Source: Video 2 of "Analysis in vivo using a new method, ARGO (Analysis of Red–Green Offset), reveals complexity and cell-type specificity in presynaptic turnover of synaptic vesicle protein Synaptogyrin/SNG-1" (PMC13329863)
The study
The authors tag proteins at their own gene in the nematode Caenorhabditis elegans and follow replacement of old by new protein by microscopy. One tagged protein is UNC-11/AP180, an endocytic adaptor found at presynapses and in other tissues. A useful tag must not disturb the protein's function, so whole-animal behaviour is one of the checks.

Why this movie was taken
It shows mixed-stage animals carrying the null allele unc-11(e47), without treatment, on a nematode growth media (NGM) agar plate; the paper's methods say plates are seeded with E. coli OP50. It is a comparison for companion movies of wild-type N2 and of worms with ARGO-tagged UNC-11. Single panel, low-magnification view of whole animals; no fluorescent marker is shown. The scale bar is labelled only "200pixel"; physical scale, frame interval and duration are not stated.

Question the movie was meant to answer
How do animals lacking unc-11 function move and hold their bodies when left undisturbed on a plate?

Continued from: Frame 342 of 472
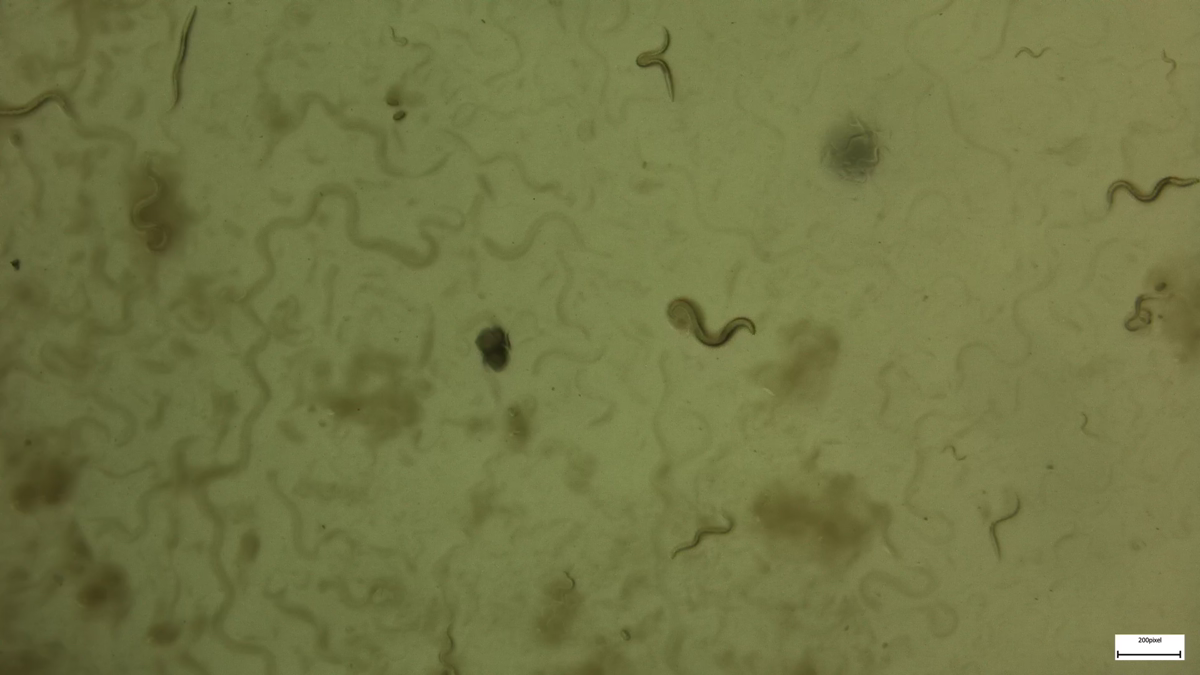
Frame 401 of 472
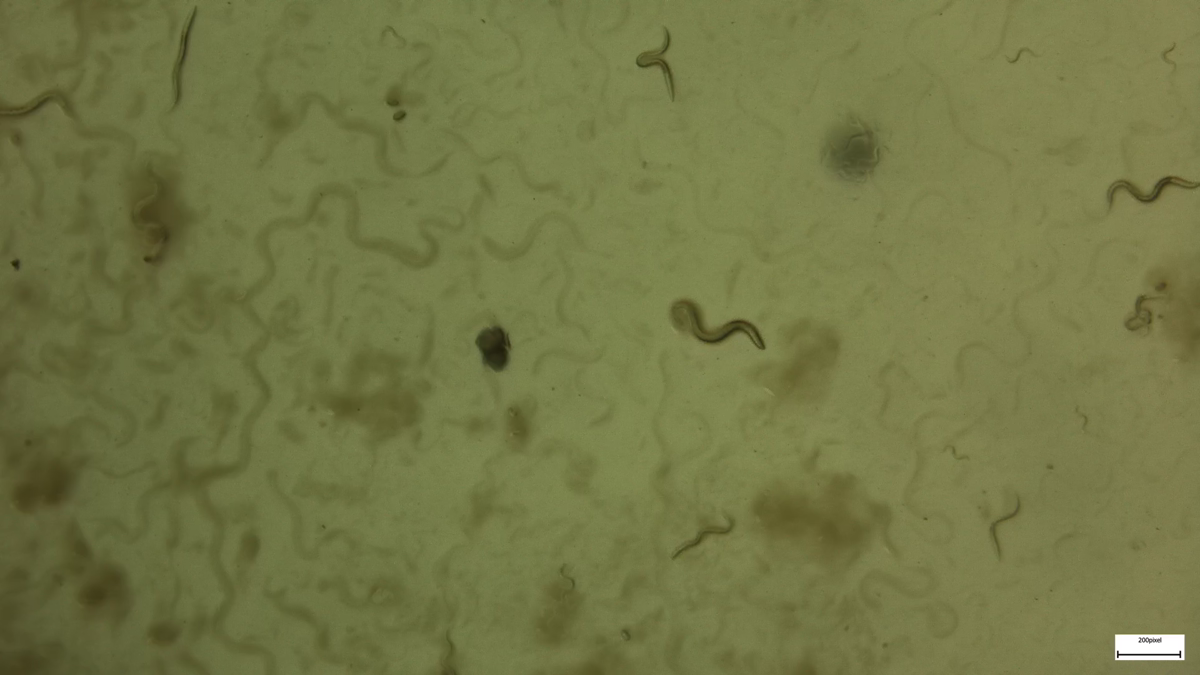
The coiled mutant's head-swing circuit keeps cycling, and forward progress picks up again after the near-stall. The probable head gradually releases its hook until it points outward, dips again toward the same side, then partly straightens while still angled that way, without crossing over. These look like small head movements superimposed on the new half-wave, as in the earlier one-sided cycle.

The crest behind the head stays almost fixed on the agar while more body extends ahead of it, and the middle bend becomes shallower. The free stretch gains most of a body width, and the loop edges forward by less than that. This suggests that the front is sliding through its own bend, as in normal crawling, with less slip than in the last interval. Simple straightening may contribute to the reach. Progress remains slight, which fits weak motor output.

The tiny upper-right larva keeps creeping at its earlier pace, passing its bends backward along the body. The larva near the upper edge opens its loop into a hairpin and leaves the deep turn. The smaller worm below lowers and extends its front end, and the large worm near the right edge bends and re-extends its head, without travelling. The folded animal stays still.

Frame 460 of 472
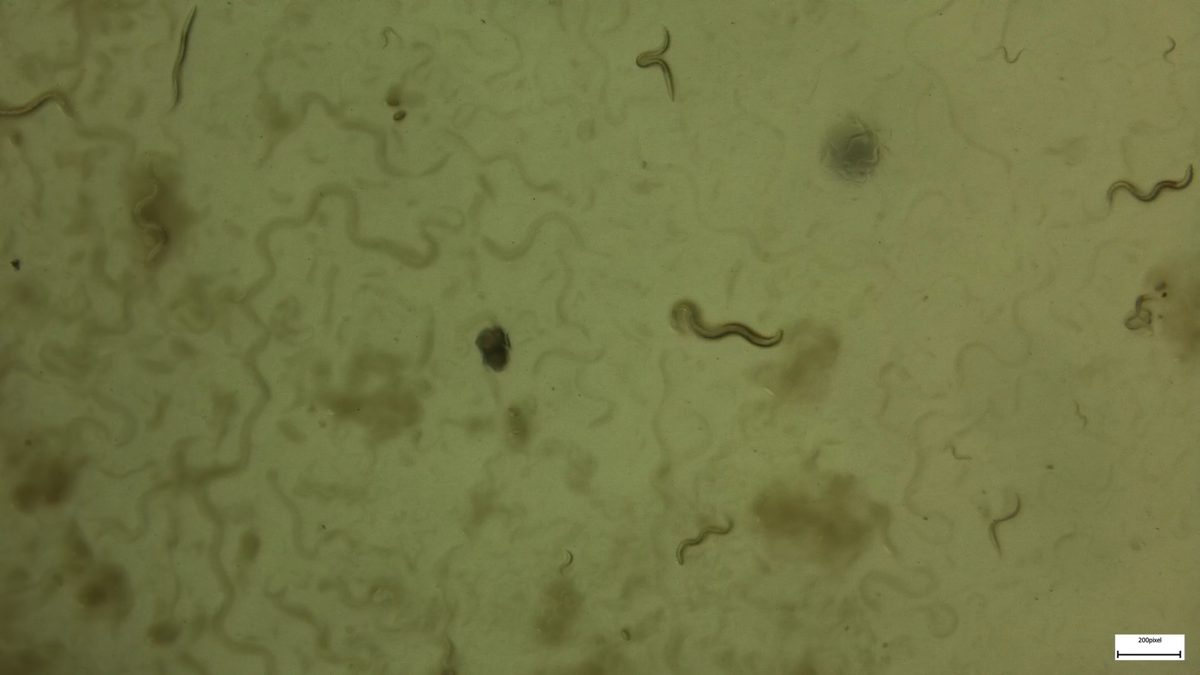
The coiled mutant's motor circuit starts another half-wave, completing a slow alternation at the front. The probable head releases its bend and swings outward early in the interval, then makes small tip flexions for a while and finally contracts into a hook on the opposite side. The bends behind it persist but become shallower, so successive alternating curves again run from head to loop.

The free stretch gains most of a body width while the loop keeps its outer edge but looks less filled, as if body were being drawn out of it. That supports sliding through a nearly fixed bend, although straightening accounts for part of the reach. Weak transmission would explain why so much head activity yields so little travel.

The smaller worm below curls its lower end into a more S-like wave, and the large worm near the right edge bends its head end. The larvae near the upper right keep creeping, each by well under half a body length, while the folded animal stays still. The mutants can thus make waves, but among the larger worms these yield only very slow crawling here.

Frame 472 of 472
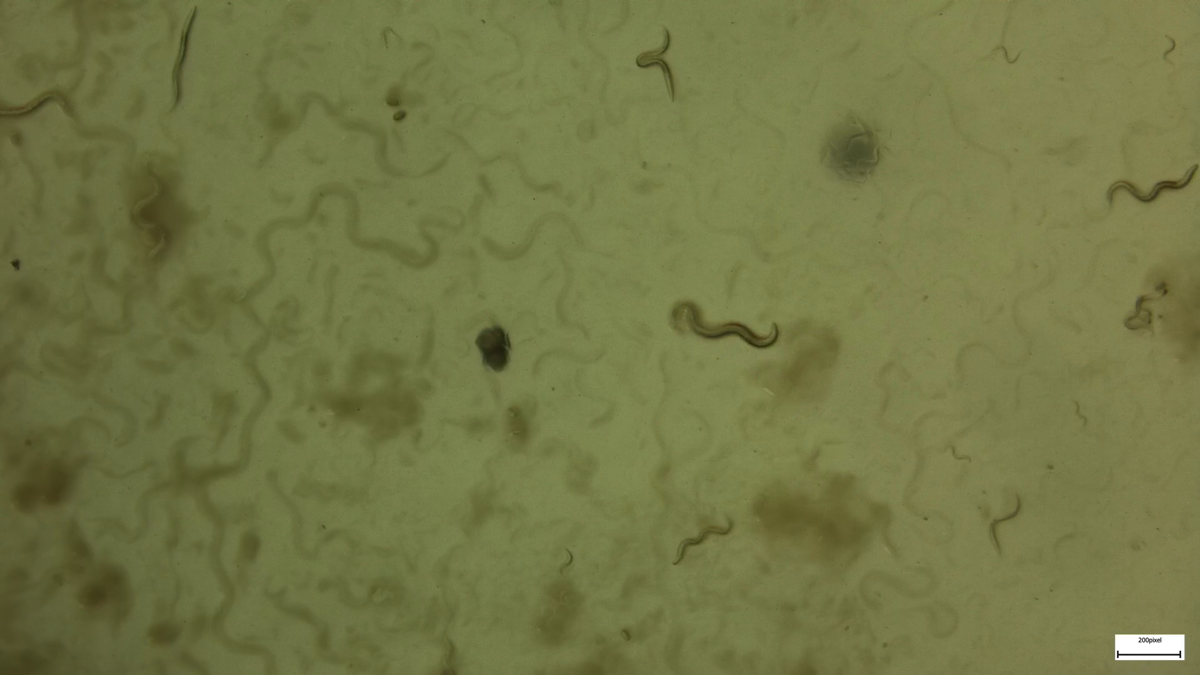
The coiled mutant's head and neck muscles keep contracting on the side they had just switched to, so the new half-wave grows rather than fading. The probable head closes gradually into a deep hook, and the curve now includes more of the neck behind the tip. The bends farther back and the loop stay almost fixed, so the head pulls in slightly and the animal gains no ground. The strengthening bend again argues for reduced, not blocked, transmission, which agrees with recordings from this allele: evoked currents at the neuromuscular junction fall to about 6% of wild type without vanishing [PMC12893657].

The smaller worm below relaxes its curled lower end, and the large worm near the right edge unbends its head outward; neither travels. The folded animal remains still.

The movie therefore ends with viable mutants that bend actively but, among the larger worms, crawl little. In the coiled animal the deficit lies both in how slowly each half-wave follows the last and in how little travel it yields. Attributing this to weak vesicle recycling rests on other work, and judging its severity needs the wild-type movie.

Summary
Worm crawling needs alternating dorsal and ventral contraction, relayed backward by motor neurons that continually recycle synaptic vesicles. In other work, loss of UNC-11/AP180 misplaces synaptobrevin and enlarges vesicles, and in unc-11(e47) evoked currents at the neuromuscular junction fall to about 6% of wild type [PMC12893657]. Frame interval is unknown, so times are frame numbers.

At frame 1 one mutant is tightly coiled. It frees its head by frame 52, then switches bending side near frames 97, 181, 314 and 402: a slow but continuing alternation, with small same-side flexions superimposed (clearest at frames 221–284). Its tail slips out beside the coil near frame 185. From frame 52 to 472 the stretch outside the coil slightly more than doubles, growing in most intervals and least around frames 256–342. The loop's outer edge shifts by less than a body width, so body is drawn out of the coil. Some bends stay nearly fixed on the agar (frames 111–164), while others slip back (frames 284–342). The large right-edge worm backs up by one to two body widths (frames 75–150), then edges forward again. An upper-right larva creeps almost two body lengths, one lower worm slides out at the field edge, and a folded animal never visibly moves.

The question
The movie, with its companions, answers partly. Undisturbed mutants hold varied postures: a tight coil (frame 1), a fixed fold (all frames), a looped worm near the right edge (all frames), a larva's passing loop (frames 250–342) and sinuous curves. They bend actively, but larger worms travel little: the coiled animal advances perhaps two-fifths of a body length, the smaller worm below it about a fifth, and the right-edge worm almost nothing net. Wild-type adults on the companion plate change bending side at a given body point about every 25–50 frames, against 84–133 at the coiled mutant's head, and advance nearly half a body length per full wave, against roughly a fifth. ARGO-tagged adults crawl much like wild type. The timing comparison assumes equal frame intervals; advance per wave does not. Stage also differs: no mutant here is as large as those adults, and a juvenile on the wild-type plate moves only about 0.6 body lengths. The movie cannot give absolute speed or separate the mutation from pausing on food. Elsewhere, neuronal UNC-11 restores crawling speed in another unc-11 null to near wild type [PMC12893657], and e47 worms thrash more slowly and variably [PMC8082290], so a neuronal cause is likely.

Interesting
First, two small upper-right larvae cover more than one body length each (frames 1–472), more than the larger mutants and similar to a moving larva on the wild-type plate, where others stay put. Larval circuits or smaller bodies may tolerate weak transmission better. Low confidence, with few animals; track staged mutants and wild type, scaled to body length.

Second, the coiled animal's head repeatedly flexes within one long half-wave (frames 221–313) while its advance nearly stalls. Head motor neurons may sustain activity better than ventral cord neurons; in other work, SMD head neurons still show calcium oscillations with head bending when chemical transmission is disrupted [PMC6010301]. Weak coupling to the body could equally stall the wave. The pattern is clear, the mechanism a guess; image calcium in head and body muscle together, then restore UNC-11 in selected neurons.

Third, the folded animal and a nearly straight upper-left worm keep their shapes throughout. They could be quiescent, moulting, severely affected or dead. A larva on the wild-type plate is also motionless, so stillness alone does not indicate the mutation. Prod them, score pharyngeal pumping, and follow them for hours. If alive, such variation would show that identical genotypes give different motor states.

